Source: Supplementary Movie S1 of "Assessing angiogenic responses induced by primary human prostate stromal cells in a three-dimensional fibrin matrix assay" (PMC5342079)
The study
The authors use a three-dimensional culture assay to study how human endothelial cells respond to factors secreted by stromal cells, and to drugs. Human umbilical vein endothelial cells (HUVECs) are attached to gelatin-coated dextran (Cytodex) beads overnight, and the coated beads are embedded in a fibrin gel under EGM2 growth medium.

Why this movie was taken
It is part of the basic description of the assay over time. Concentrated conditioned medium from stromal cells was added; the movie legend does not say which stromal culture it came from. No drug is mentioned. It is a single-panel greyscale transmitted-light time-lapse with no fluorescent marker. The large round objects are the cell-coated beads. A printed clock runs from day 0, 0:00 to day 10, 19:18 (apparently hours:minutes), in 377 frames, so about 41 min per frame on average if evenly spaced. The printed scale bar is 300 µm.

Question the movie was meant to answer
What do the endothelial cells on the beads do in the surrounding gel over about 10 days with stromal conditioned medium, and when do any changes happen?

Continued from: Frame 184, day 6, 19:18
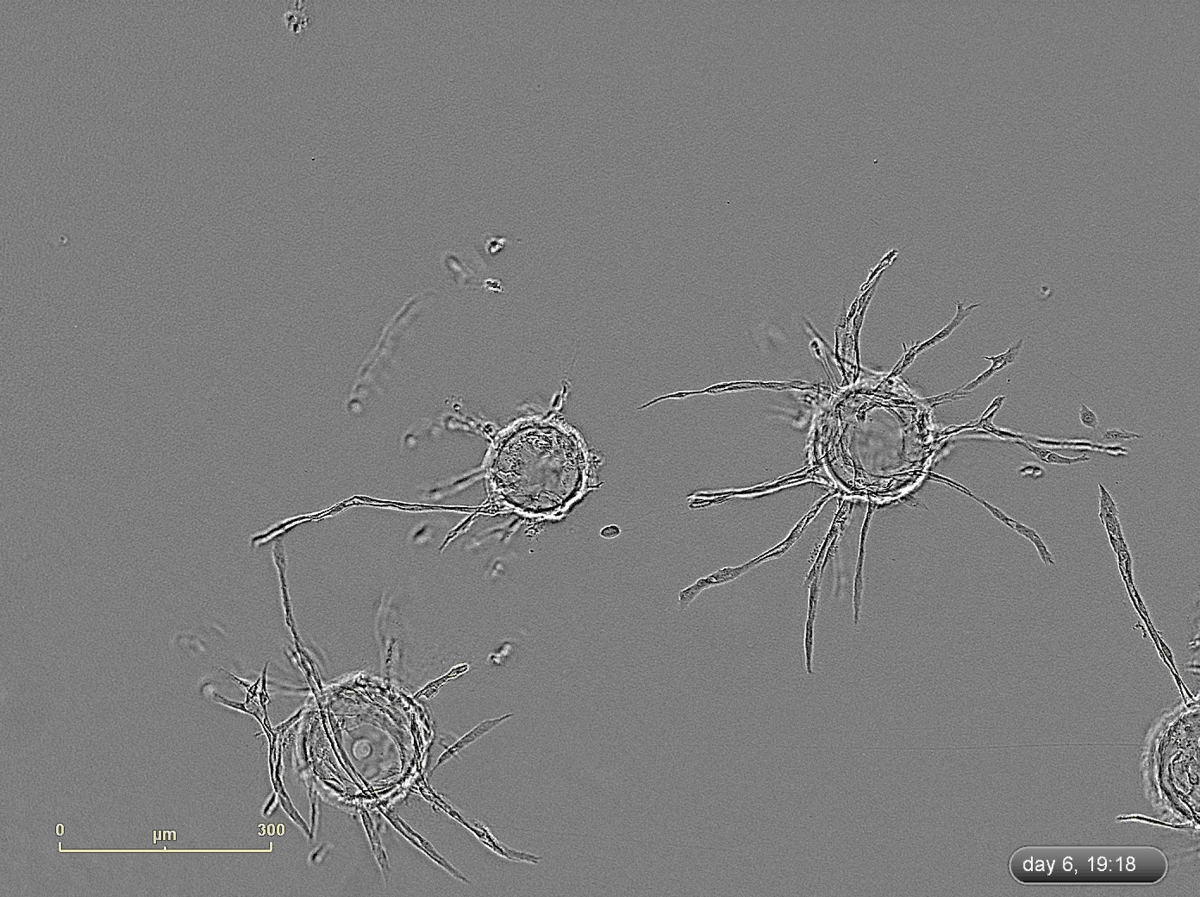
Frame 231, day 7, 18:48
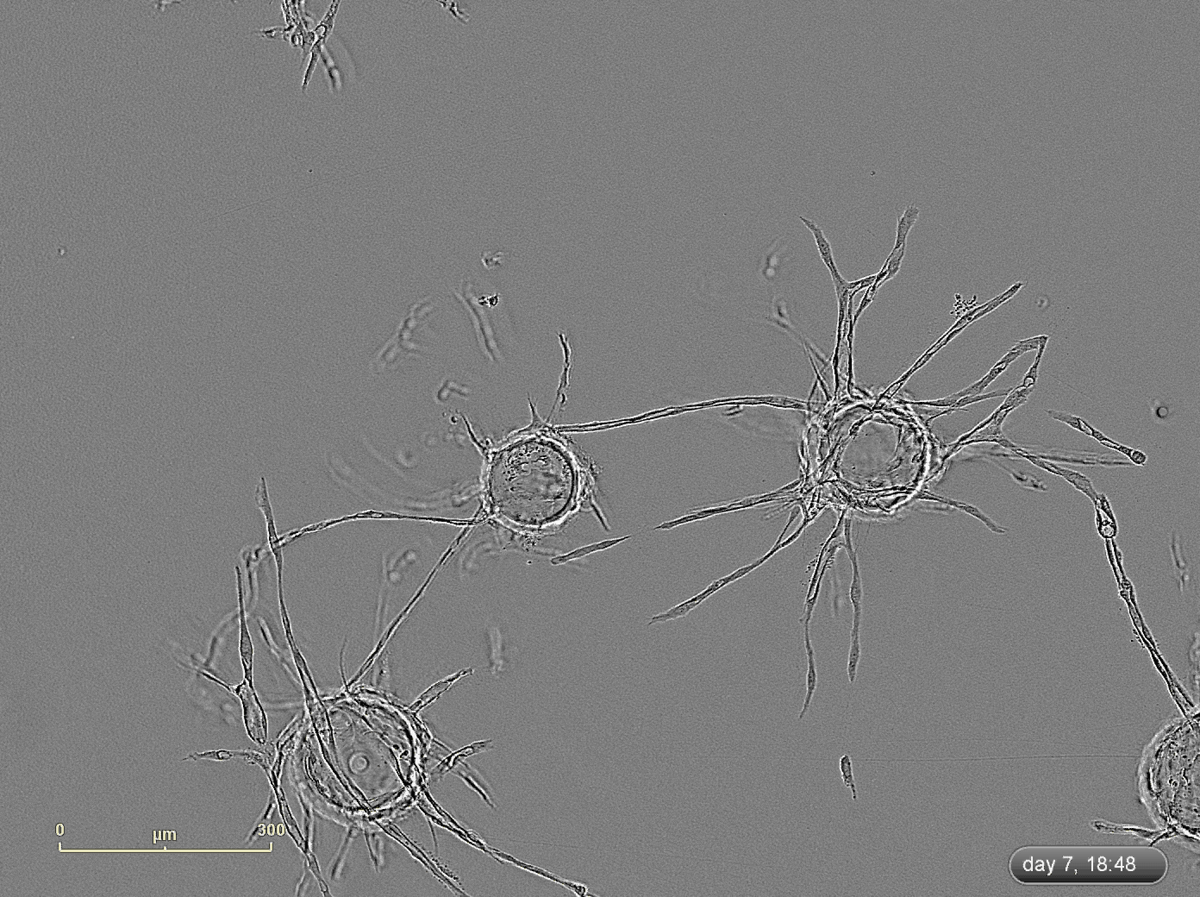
The endothelium is now linking its beads faster than it loses contacts, so all four are joined in projection. The right-hand and partly visible beads' sprouts met again by about day 6, 22:18 to 23:18 and now form one chain. The right-hand bead's upper-left sprout advanced at roughly 9 µm/h and reached the smallest bead by day 7, 14:48, and the smallest bead's thin lower sprout has reached the lower-left bead. Contact probably leads to VE-cadherin junctions, but fusion and lumens remain unproven. The older crossing is weaker evidence, since both sprouts continue past it at different depths.

The clearest joining is on one bead: two neighbouring sprouts of the right-hand bead came into contact near their tips by about day 7, 15:18, the end projecting beyond the contact rounded up and drew back, and a smooth, closed loop was left. This resembles tip-to-tip anastomosis.

Losses persist: the right-hand bead's downward sprout shed its tip cell by 10:48. A compact cell riding on the upper-right sprout broke into a granular cluster by 17:18, probably a dying cell, while the sprout beside it stayed intact. Shedding itself need not mean death: the rounded cell lost from the left sprout had respread as a spindle by 23:18, apparently rejoined that sprout, and separated again by 14:48.

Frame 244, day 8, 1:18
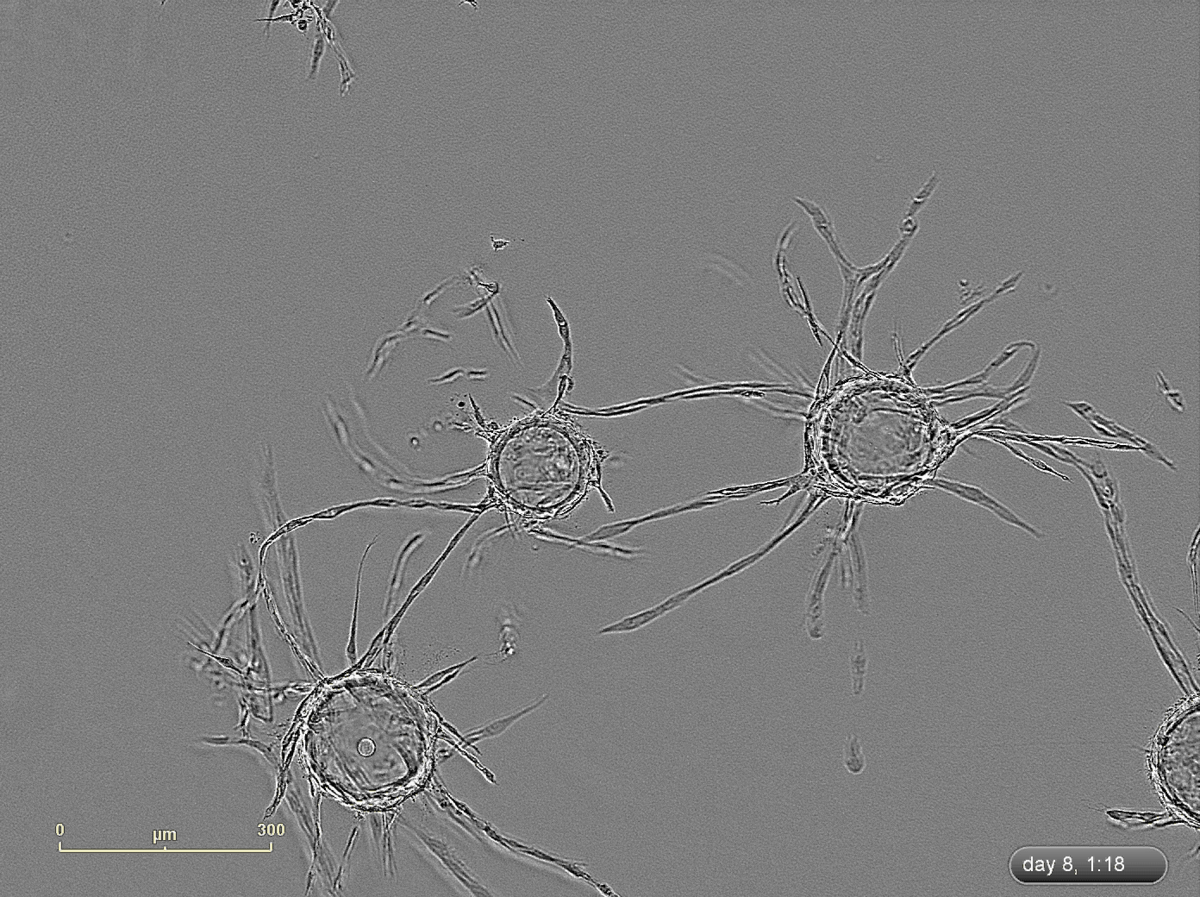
The endothelium keeps extending and breaking its sprouts side by side, now on the same bead. The right-hand bead's lower-left sprout advanced roughly 85 µm, about 13 µm/h, and the sprout above it closed its gap to the separated spindle by about day 7, 20:48, supporting repeated breakage and rejoining. Meanwhile, its two downward sprouts failed in turn: by 23:18 one had shed a spindle-shaped tip cell, leaving a rounded stump, and by 23:48 the other had thinned and then recoiled by about 55 µm within half an hour to a blunt end. So fast a recoil fits a stretched stalk whose hold at the tip gave way. The cell shed earlier below them stays alive in shape, lengthening and then rounding into two lobes at day 8, 0:18; division or blebbing could explain this. The loop formed by two joined sprouts on the right of the same bead persists through these hours, so that contact is adhesive.

The lower-left bead still recruits invaders, including a thin new upward arm. The changed focus now separates its older upper sprout from the smallest bead's arching one, so that contact was probably a crossing; the arch itself appears to curve down to the lower-left bead.

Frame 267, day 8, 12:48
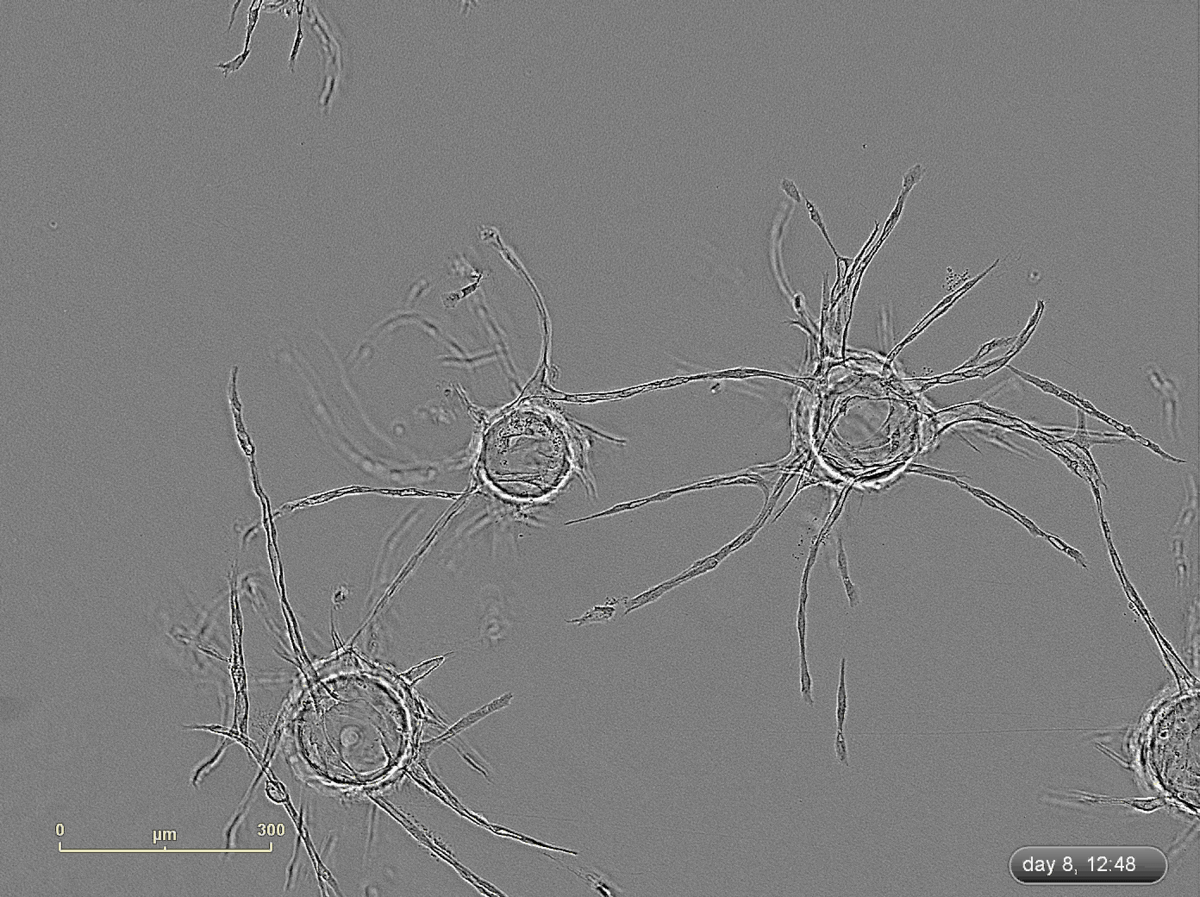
The endothelium is repairing failed sprouts: the right-hand bead's recoiled downward sprout regrew about 105 µm by 12:48, so losing its hold need not end a sprout. The regrowth was uneven. It covered roughly 70 µm between 3:18 and 5:18, which brought it almost back to its former reach, and then slowed to about 4 µm/h. The cells probably re-entered a track they had already cleared in the fibrin and had to dig again near its end. The two shed bodies below it had joined into one spindle chain by 2:48, and the separate spindle on the bead's right reached back to a bead sprout in the last two hours, again favouring reversible junctions.

Joined sprouts are also merging. By 2:18 the loop on the right of that bead had let go of its lower base and attached to a neighbouring strand, and its opening then narrowed to a slit, as if the two walls were zipping together.

Extension elsewhere is steady, at about 8 to 9 µm/h in the smallest bead's upward arm and the lower-left bead's tall sprout. The right-hand bead's lower-left sprout instead stalled: its tip turned granular by 3:18 and now nearly pinches off, suggesting blebbing or death. The lower-left bead's thin new arm shortened markedly. The upper link between the smallest and right-hand beads has held throughout, favouring adhesion.

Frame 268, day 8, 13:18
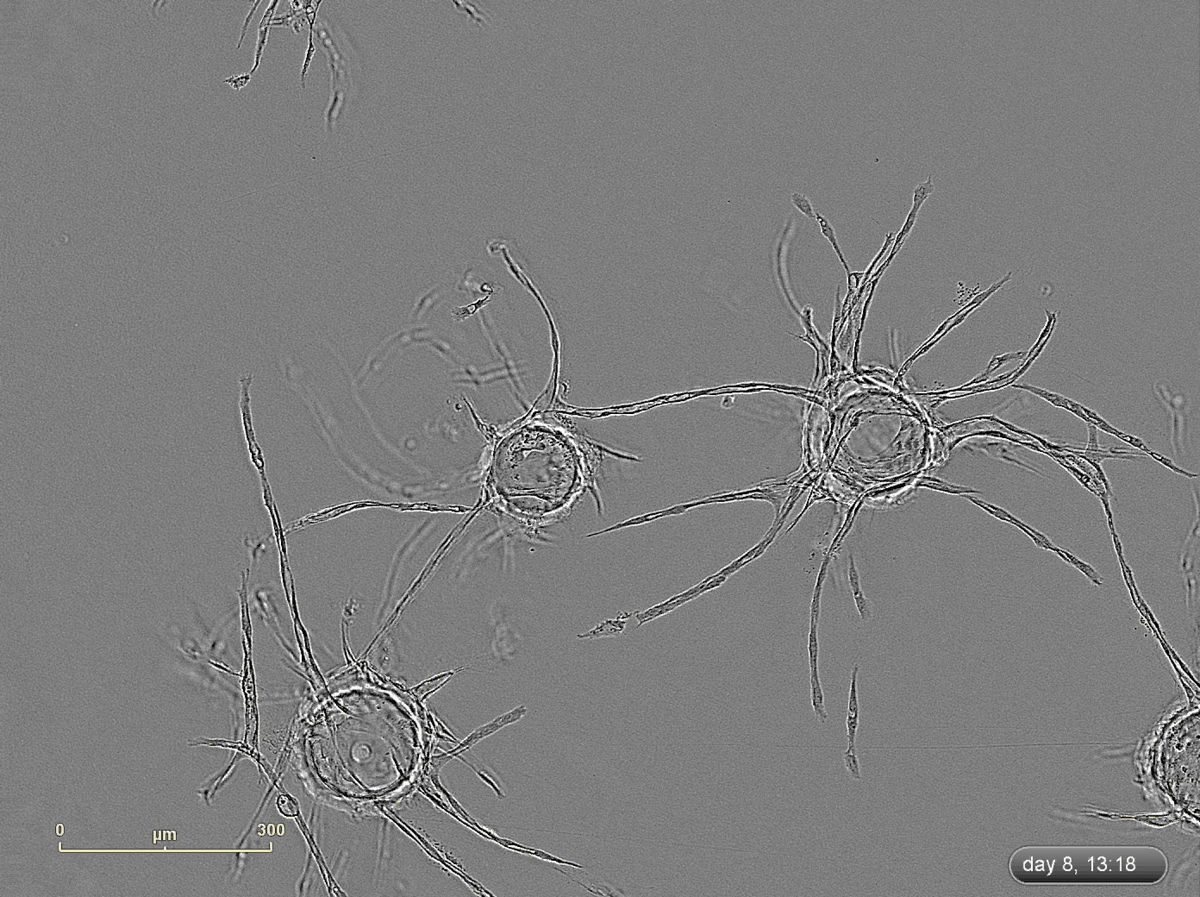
The endothelial network shows no clear change in this half hour. The beads and nearly all sprouts shift together by roughly 25 µm, so this is movement of the field or gel, not migration. At the 8 to 10 µm/h seen earlier, a sprout would gain only about 5 µm, so apparent stillness does not mean growth has stopped. The regrown downward sprout may be slightly longer, and the left sprout above the granular-tipped one looks about 10 µm shorter, but both differences are small enough to come from focus.

The right-hand bead's lower-left sprout keeps its granular tip, joined at most by a thin strand, while the stalk behind retains continuous outlines. Any damage therefore still seems confined to the leading cell, though death is unproven. The upper link between the smallest and right-hand beads persists, and no new detachment or recoil is visible.

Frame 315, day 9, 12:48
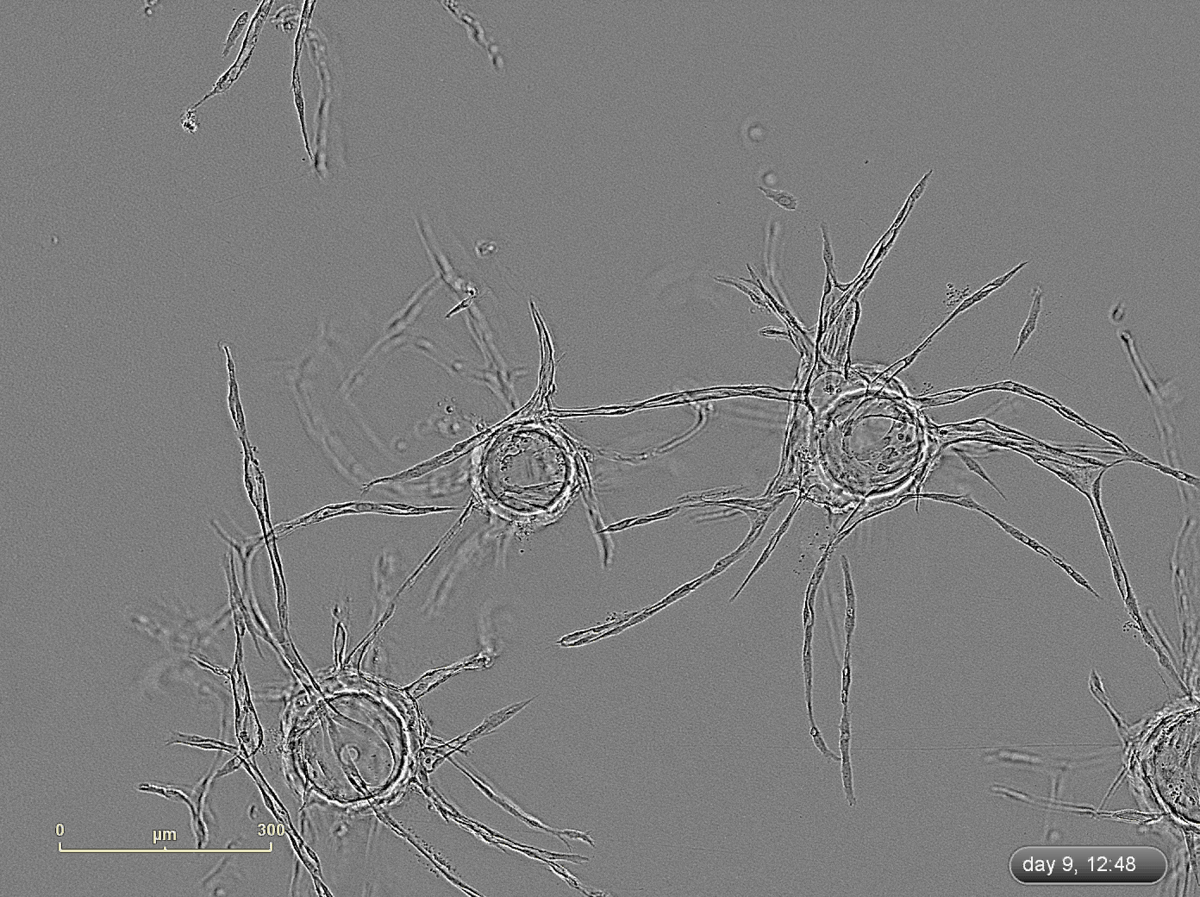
The endothelial network is still being remodelled, with repair and new contacts nearly matching losses. The right-hand bead's lower-left sprout is continuous again and tapers past granular debris left beside it. Its damaged tip therefore did not end growth: a follower probably took over, though the leading cell may have recovered after blebbing. Below that bead, the separated spindles had joined by about day 9, 4:18 into a free chain some 330 µm long, now touched by the regrown sprout. On its right, the once separate spindle first joined the merged loop sprout as a branch, seen at day 9, 0:18; by 5:48 it continued that sprout as one long arch, while the loop's former tip lay detached as a spindle. A lost cell was thus built into a new path. The upper-right sprout also broke at 0:18 and was joined again by 3:18.

By day 8, 17:18 the same bead's left sprout met a short arm from the smallest bead. The contact persists, but that arm now runs past it and partly out of focus, so a crossing remains possible. The upper link still holds.

Losses continue: the smallest bead's upward arm shortened by roughly 80 µm, leaving a rounded body near its old tip, probably by traction failure or tip-cell death. On the right-hand bead, two spindles now lie detached while new side sprouts grow. Lumens remain unproven.

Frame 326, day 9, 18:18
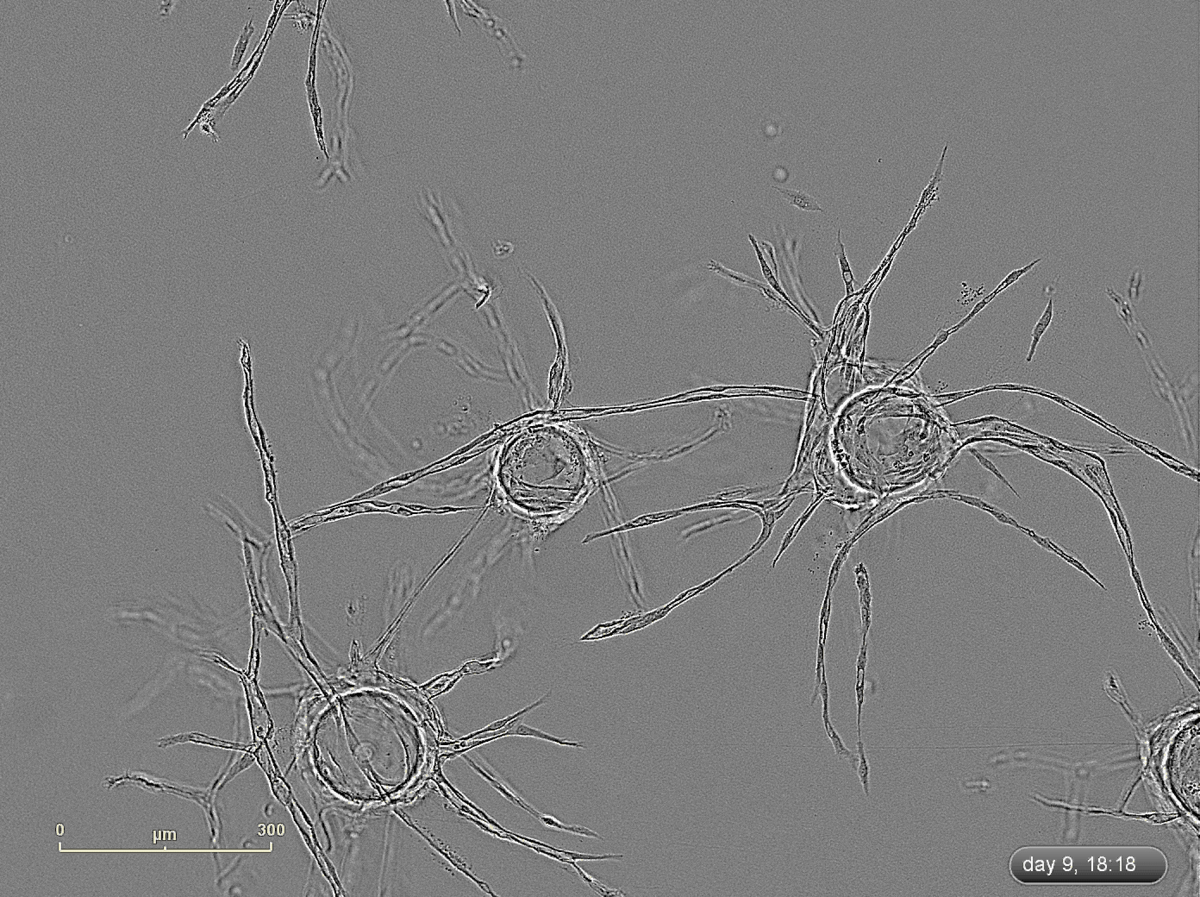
The endothelium is still extending and repairing, most clearly where one sprout uses a neighbour as its path. The smallest bead's upper-left sprout advanced roughly 130 µm, mostly before 15:48, and now converges with the sprout below it near the lower-left bead's tall sprout. That is well above the steady 8 to 10 µm/h and closer to the burst of a sprout regrowing over ground it had lost, so its tip may have spread along existing cells or a cleared track. Sprouts have also reached about 20 µm/h through open gel, however, so speed alone does not prove this; fusion is unproven.

The lower-left bead gained a second branch from about 15:48, webbed at its base and first frayed at its tip, suggesting lamellipodial spreading, although entry into focus may exaggerate its speed. The smallest bead's upward arm appears to be regrowing, while a short downward-left sprout on the right-hand bead shortened by some 55 µm.

The contact formed at day 8, 17:18 now looks like a crossing: both sprouts grew past it, one sharp and the other defocused. The upper link and free-chain contact persist, but the thin lower link narrowed, perhaps as cell bodies left it.

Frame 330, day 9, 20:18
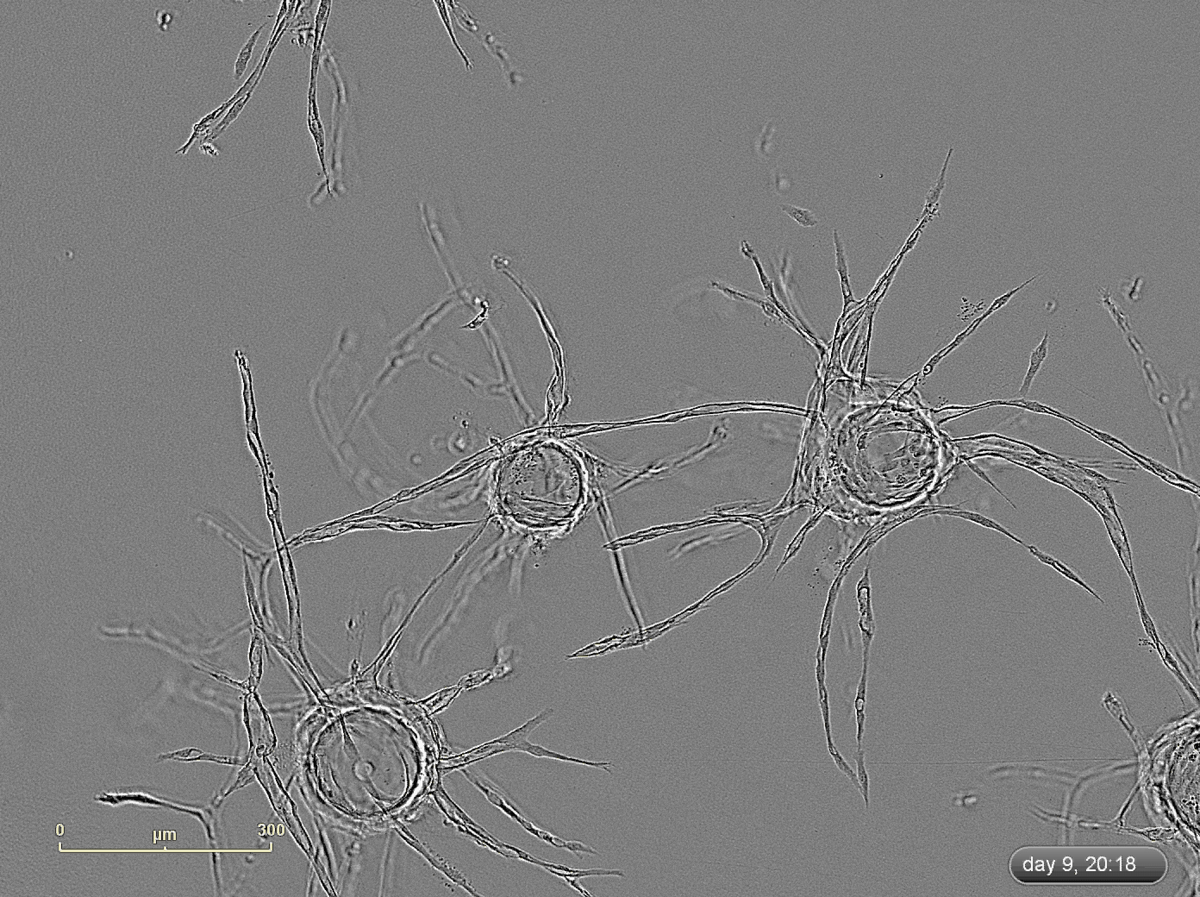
The endothelium is still mending gaps while retracting elsewhere, even within these two hours. The smallest bead's upward arm crossed the roughly 40 µm gap to the rounded body left near its old tip, touching it by 19:18. That burst beats the steady 8 to 10 µm/h, as did an earlier regrowth over lost ground, so a thin protrusion may have followed an already cleared track; because bursts also occur in open gel, this stays a guess. Whether it rejoined a living cell or met debris is unclear. On the right-hand bead's other side, a detached spindle stretched a fine process toward, and perhaps onto, the sprout below it.

The smallest bead's downward-right arm now meets the right-hand bead's lower-left sprout in projection and, by 20:18, slightly overlaps it. Both are sharp there, making contact plausible, but the arm also came into focus and fusion is unproven. That sprout gained about 15 µm, whereas the one above shortened by about 25 µm. The lower-left bead's forked arm lengthened one prong by roughly 35 µm. The thin lower link looks broader again, perhaps as cell bodies re-entered it; the upper link holds.

